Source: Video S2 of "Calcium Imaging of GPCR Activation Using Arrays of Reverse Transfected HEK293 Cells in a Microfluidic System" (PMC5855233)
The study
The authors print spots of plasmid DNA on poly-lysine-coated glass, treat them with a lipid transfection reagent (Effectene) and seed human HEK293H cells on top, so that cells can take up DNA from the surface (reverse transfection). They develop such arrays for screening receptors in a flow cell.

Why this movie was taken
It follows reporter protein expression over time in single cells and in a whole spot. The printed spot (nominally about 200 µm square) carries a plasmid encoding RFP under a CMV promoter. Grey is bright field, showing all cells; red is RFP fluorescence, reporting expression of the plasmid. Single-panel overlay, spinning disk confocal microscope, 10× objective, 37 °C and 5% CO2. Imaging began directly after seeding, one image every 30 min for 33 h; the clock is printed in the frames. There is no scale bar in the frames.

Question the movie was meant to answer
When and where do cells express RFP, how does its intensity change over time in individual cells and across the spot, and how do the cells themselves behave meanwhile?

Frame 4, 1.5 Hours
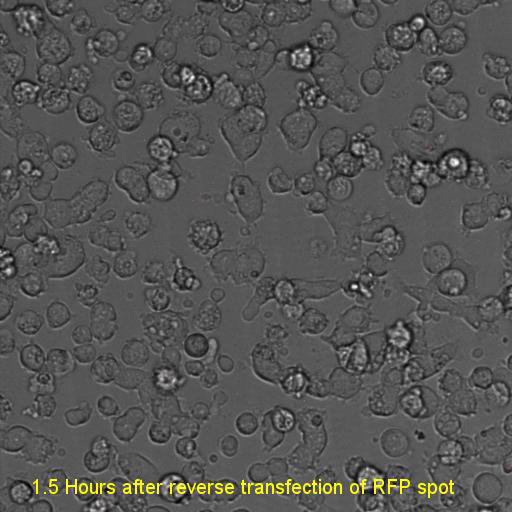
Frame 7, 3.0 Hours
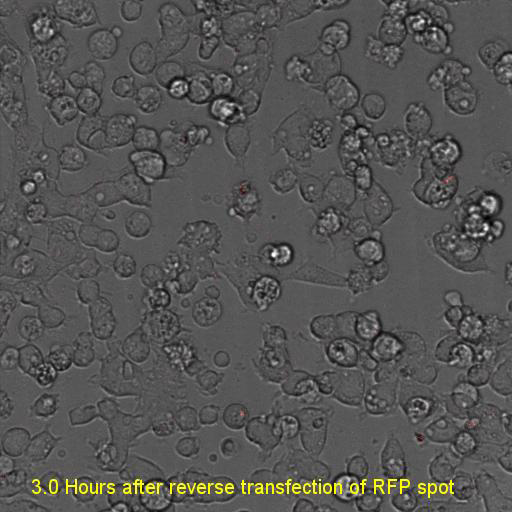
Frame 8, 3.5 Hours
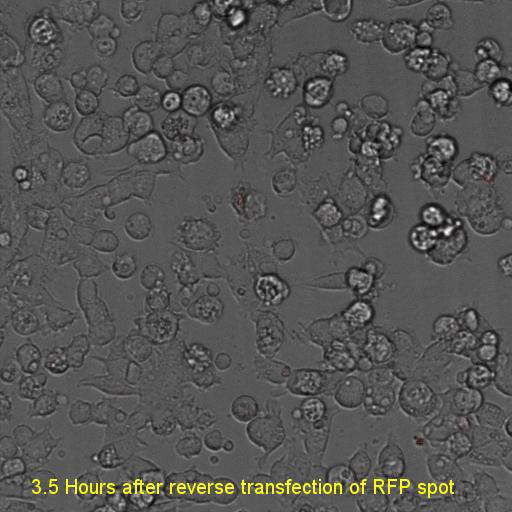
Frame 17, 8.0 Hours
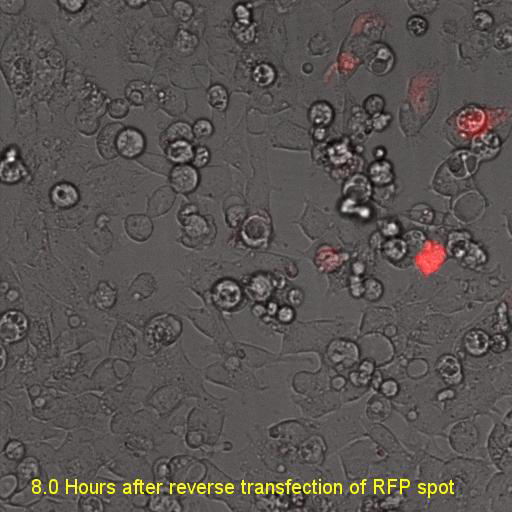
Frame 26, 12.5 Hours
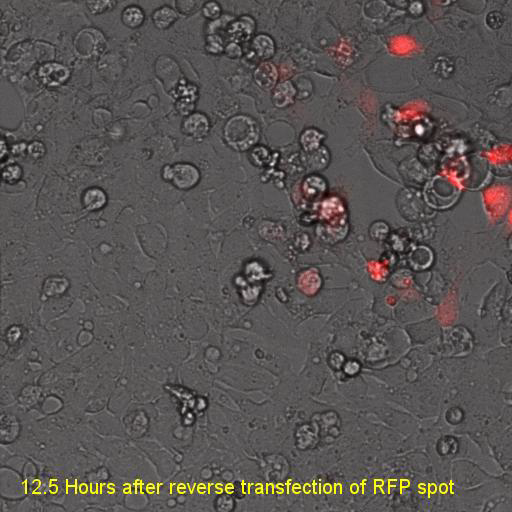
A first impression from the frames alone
The region that will express RFP keeps bare glass and clumps of rounded cells while the rest closes into a layer. The left and lower fields become a nearly continuous thin layer by about 8 h, but the centre-right holds open glass and blebbed clumps until about 12-13 h, then fills by about 14-15 h. Expressers border and fill this area. The printed mix may delay adhesion, damage cells or make them detach locally, so the spot could be visible as a zone of poor attachment before it is outlined by RFP. This would also bias which cells are available to express.

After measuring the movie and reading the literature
Printed DNA spot area briefly loses cell cover
In one movie of one spot, the area where cells later glow red was seeded like its surroundings but became barer at about 2.5-4 hours and collected clumps of rounded cells from about 4.5 hours, and without a control field the cause cannot be told.

This is one spot in one movie with no unprinted or DNA-free field, so the cause cannot be tested here; what follows is an association in space and time.

Cells were seeded on a slide with a printed spot of plasmid, gelatin and sucrose, under Effectene laid over the whole array. The first reader thought that the area later marked by RFP stayed bare and clumped while the rest closed. Part of this holds, at other times than stated.

Seeding was even: an automatic circle finder gave 103 inside and 193 outside the RFP-drawn region at 0 h, 14.1 against 13.7 per 10,000 pixels. Bare glass in the region then rose from 11% to 22% at 4 h while falling to 6% far away, and clump signal rose from 15% to 27% at 7 h against 9%. When each outline is shifted around the field, the bare excess at 2.5-4 h stands out in 4 of 4 outlines (p 0.001-0.013) and at 0 h in 0 of 4. Clumps stand out in 4 of 4 from 4.5 h to 14 h, but in 0 of 4 at 2.5-4 h. The outlines overlap and the p values are uncorrected. In a fixed grid bare area rose in 4 of 5 spot tiles, two of them strongly, and 0 of 4 others.

Several results go against the reading. The centre tile was the barest at seeding and never rose. At 4.5-7 h the bare excess passes in only 2 of 4 outlines and after 7.5 h in none. One central-right gap lasts to 12.5-13 h, but gaps outside last to about 10 h. Clumps remain after the gap closes. Noise differs between the two areas from 8 h.

I favour a local effect of the printed mix at about 55%. Lipid alone is not the difference, and RFP is unlikely to start it. Whether gelatin loosens cells or lipid-DNA complexes harm them is untested, as are death and any bias in which cells express. Chance clumping of HEK cells is the main rival. The outline also comes from cells that had moved, and the print edge is not visible.

The paper gives attachment and confluence for the whole field and shows the clumps in Fig. 2B without comment; Fig. 3 has 0 ng spots but only fluorescence; Fig. S2 could not be seen. The nearest known work shows spots with fibronectin speeding attachment. What is left is an opposite, temporary effect in one gelatin spot: modest, and cheap to check with blank prints.

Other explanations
1. Chance pattern plus HEK aggregation, with cells drawn into clumps baring nearby glass (about 30%). For: n=1; sparse centre tile from 0 h; gaps and clumps outside too; multiple windows tested. Against: equal seeding density and shift tests at 2.5-4 h of 0.001-0.013.
2. The RFP outline follows the cells rather than the print: expressers move into or border gaps, or loose cells take up DNA more readily (about 10%). For: red centroid moves left from x about 445 (14 h) to 373 (30 h). Against: outlines from 8-16.5 h give the same early result, though they too come from cells that had moved.
3. Imaging: focus, shading, red bleed, display change (about 5%). For: noise differs in and out from 8 h; a red cast appears at 4.5 h (median R-G 13). Against: blue channel agrees, noise equal at 0 and 4 h, under 1% red pixels early.
4. RFP toxicity as the trigger: unlikely; bare area diverges at 2.5-4 h, when the paper counts about 0-3 fluorescent cells. It could add to later clumps.

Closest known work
Nearest opened: PMC3541979 (passages): time-lapse of HeLa on transfection spots with fibronectin; cells attach faster on spots than glass. Same: the print changes attachment locally on a reverse-transfection array. Differs: opposite sign, fibronectin, HeLa, adhesion in the first 20-40 min. Left as new here: a transient loss of cover with lasting clumps for HEK293H on a gelatin/sucrose/plasmid print, in one spot.
PMC5003487 (passages): review; fibronectin or other proteins in the print raise adherence and reduce migration. PMC10711006 (passages): lipofection causes caspase-dependent death and detachment in HeLa; ordinary wells. PMC5003479 (passages): gelatin/sucrose optimised and nucleic acid kept minimal against cytotoxicity; no local cover. PMC1525185 (passages): HEK293T on gelatin/plasmid spots scored by TUNEL, about gene effects. PMC5003478, PMC4802669 (passages): spots that confine cells. PMC2447460 (passages): HEK293T arrays, nothing on cover in passages read.

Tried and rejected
Delayed closure to 12-13 h as a property of the whole region: rejected; bare excess fails in 0 of 4 outlines passing at 7.5-10 and at 10.5-14 h. Finding the print edge in bright field by temporal median: none seen. Whole-field drift registration: incoherent because cells move, so no correction was made. Repeated frames: none, successive differences 14-16 grey levels. Low seeding as the cause: not supported over the region, but not excluded for the centre tile. Cell tracking and death counts were not done: 30 min gaps, dense cells, no stain. The circle count was automatic and not checked by hand.

